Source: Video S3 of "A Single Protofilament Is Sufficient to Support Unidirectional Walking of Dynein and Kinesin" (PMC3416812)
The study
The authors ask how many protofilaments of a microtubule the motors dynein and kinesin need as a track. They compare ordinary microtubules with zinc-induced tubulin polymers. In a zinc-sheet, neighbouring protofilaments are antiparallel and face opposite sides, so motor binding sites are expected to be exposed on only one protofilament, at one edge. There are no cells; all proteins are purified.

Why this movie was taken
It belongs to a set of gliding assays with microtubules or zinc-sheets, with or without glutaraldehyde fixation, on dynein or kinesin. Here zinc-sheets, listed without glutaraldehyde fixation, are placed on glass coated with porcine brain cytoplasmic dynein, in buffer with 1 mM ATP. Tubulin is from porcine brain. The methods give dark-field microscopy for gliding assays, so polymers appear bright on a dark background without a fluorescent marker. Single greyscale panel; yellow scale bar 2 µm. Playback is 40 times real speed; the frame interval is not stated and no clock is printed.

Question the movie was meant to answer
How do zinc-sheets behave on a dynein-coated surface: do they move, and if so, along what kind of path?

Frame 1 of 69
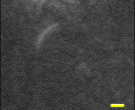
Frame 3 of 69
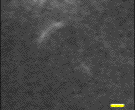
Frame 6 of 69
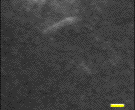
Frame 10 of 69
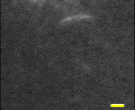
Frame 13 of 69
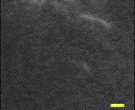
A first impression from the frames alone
Dynein drives the sheet through about 460° in one rotational sense without straightening out or reversing its turn. Seen: both ends advance together around a loop. The heading is nearly reversed by frames 25-26, regained near frame 56, and passed again by about 100° at frame 69, while the scatterer inside the loop stays put. Established: ordinary microtubules offer many parallel tracks and need not turn persistently when gliding. Inference: a turn bias travels with the sheet or with its contact with dynein, through edge-biased pulling, preferred lattice curvature or sideways dynein stepping. This is the main answer to the stated question, but it rests on one polymer.

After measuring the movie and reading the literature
Dynein drives a tubulin sheet in circles
One flat tubulin ribbon (the only moving one filmed here) pulled by dynein motors turned steadily clockwise through about one and a quarter circles without reversing, a circular path that the authors themselves report and plot.

Three tests the wider claim needs could not be made: a second unfixed sheet on dynein is not filmed, my microtubule tracking failed, and the face on the glass is not visible. What follows is one sheet, with its cause untested.

A zinc-sheet is a flat tubulin ribbon expected to offer motors a single protofilament at one edge. Here one ribbon, about 5 µm long, glides over dynein. Its long axis turns 453° clockwise over about 57-60 µm, and 68 of 68 frame-to-frame steps have the same sign. The axis stays along the direction of travel, and a stationary scatterer moves less than half a pixel, which excludes drift.

The path is not one perfect circle: its halves fit circles of 6.7 and 7.5 µm with centres about 3.4 µm apart. The body is bent to the same side in 69 of 69 frames, median 0.11 /µm, but nearly straightens for a while. It behaves as a flexible ribbon with a persistent bias, not a rigid arc.

Circling does not need dynein. On kinesin an unfixed sheet turns 991° and a fixed one 620°, both counter-clockwise, but a polymer tracked later in the fixed-sheet movie reverses its sense. A fixed sheet on dynein barely moves. Microtubules form no loops by eye, and the paper's traces of them on dynein are nearly straight.

Other evidence weakens a general claim. Of 14 dynein sheet traces in Figure 2A, only four turn more than 230°. Mean curvature is 0.1 /µm for sheets and 0.086 for microtubules, a small difference.

The result is already in the paper. It says numerous sheet trajectories were curved or circular, labels this movie circular, and plots loops and curvatures, pointing to a flexible ribbon-like structure. The nearest other paper opened, PMC5175155, finds that protofilament bundles also circle on kinesin.

Turn sense alone is unscored in what I read. All four strongly looping dynein traces go clockwise, as a fixed-handed edge might predict, but over all 14 traces the split is seven to seven, 4/4 gives p = 0.125, and kinesin traces show both senses. This is at most a lead.

Verdict: the observation is real for this sheet. A bias belonging to the sheet or its contact is the best reading, but edge pulling and lattice bend cannot be separated, and sideways stepping is unlikely as the main cause. Interest is low because the authors report the circling themselves.

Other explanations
1. Edge-biased pulling of fixed handedness: a single exposed edge would give one sense per motor, opposite for dynein and kinesin. For: S3 clockwise, S7 counter-clockwise; 4 of 4 strongly looping dynein traces in Figure 2A clockwise. Against: over all 14 traces the split is 7 clockwise, 7 counter-clockwise; one arc turns -101°; the looping trace with a tail bends back at its end; a polymer in S8 reverses; kinesin traces show both senses by eye. 4/4 gives two-sided p = 0.125 on traces the authors chose. As a strict rule rejected; as main cause about 10%.
2. Sideways stepping by dynein: kinesin-1, established as following single protofilaments, also drives circling, and the sheet is argued to offer no parallel neighbour. About 5%; not tested.
3. Chance run of an unbiased persistent path, selected for display: 68 of 68 same-sign steps argue against it, but neighbouring steps are not independent and this is one chosen sheet. Figure S3's small curvature difference speaks for it. About 12%.
4. Drift, rotation or tether: opposed by the fixed scatterer and shifted loop centre. About 3%.

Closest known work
PMC3416812 (source, opened): the same movie, reported as circular. What remains unprinted, as far as I read, is only the signed turn of this sheet (453°, no reversal).
PMC5175155 (opened, passages): nearest other paper. Protofilament bundles split from microtubules on kinesin glide on highly curved paths and form rotating rings; a curved leading bundle steers a microtubule until it breaks off. Same: incomplete tubulin polymers circle because of their shape. Differs: kinesin, bundles split from microtubules, sub-micron rings.
PMC5522458 (opened, passages): single protofilaments translate, bundles circle; kinesin only.
PMC4569553 (opened, passages): microtubules rotating about their own long axis on kinesin and dynein; a different rotation.
PMC8866476 (abstract only): path persistence and filament stiffness of microtubules; no zinc-sheets in the abstract.

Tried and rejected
Fixed turn sense per motor: fails as a strict rule (7 clockwise, 7 counter-clockwise of 14 dynein traces; reversal in S8). One fixed circle: rejected, the centre shifts. Rigid bent rod: rejected, the body nearly straightens at times. Stage drift: rejected. Failed control: automatic microtubule tracking. The two S2 tracks merged after the filaments crossed and the S1 track stalled, so their turn values are discarded; the microtubule comparison rests on viewing and the paper's own traces. Not established: whether this movie is one of the Figure 2A traces. Frame interval not stated, so no speed in nm/s. Figure 2A turns are from hand-read vertices.

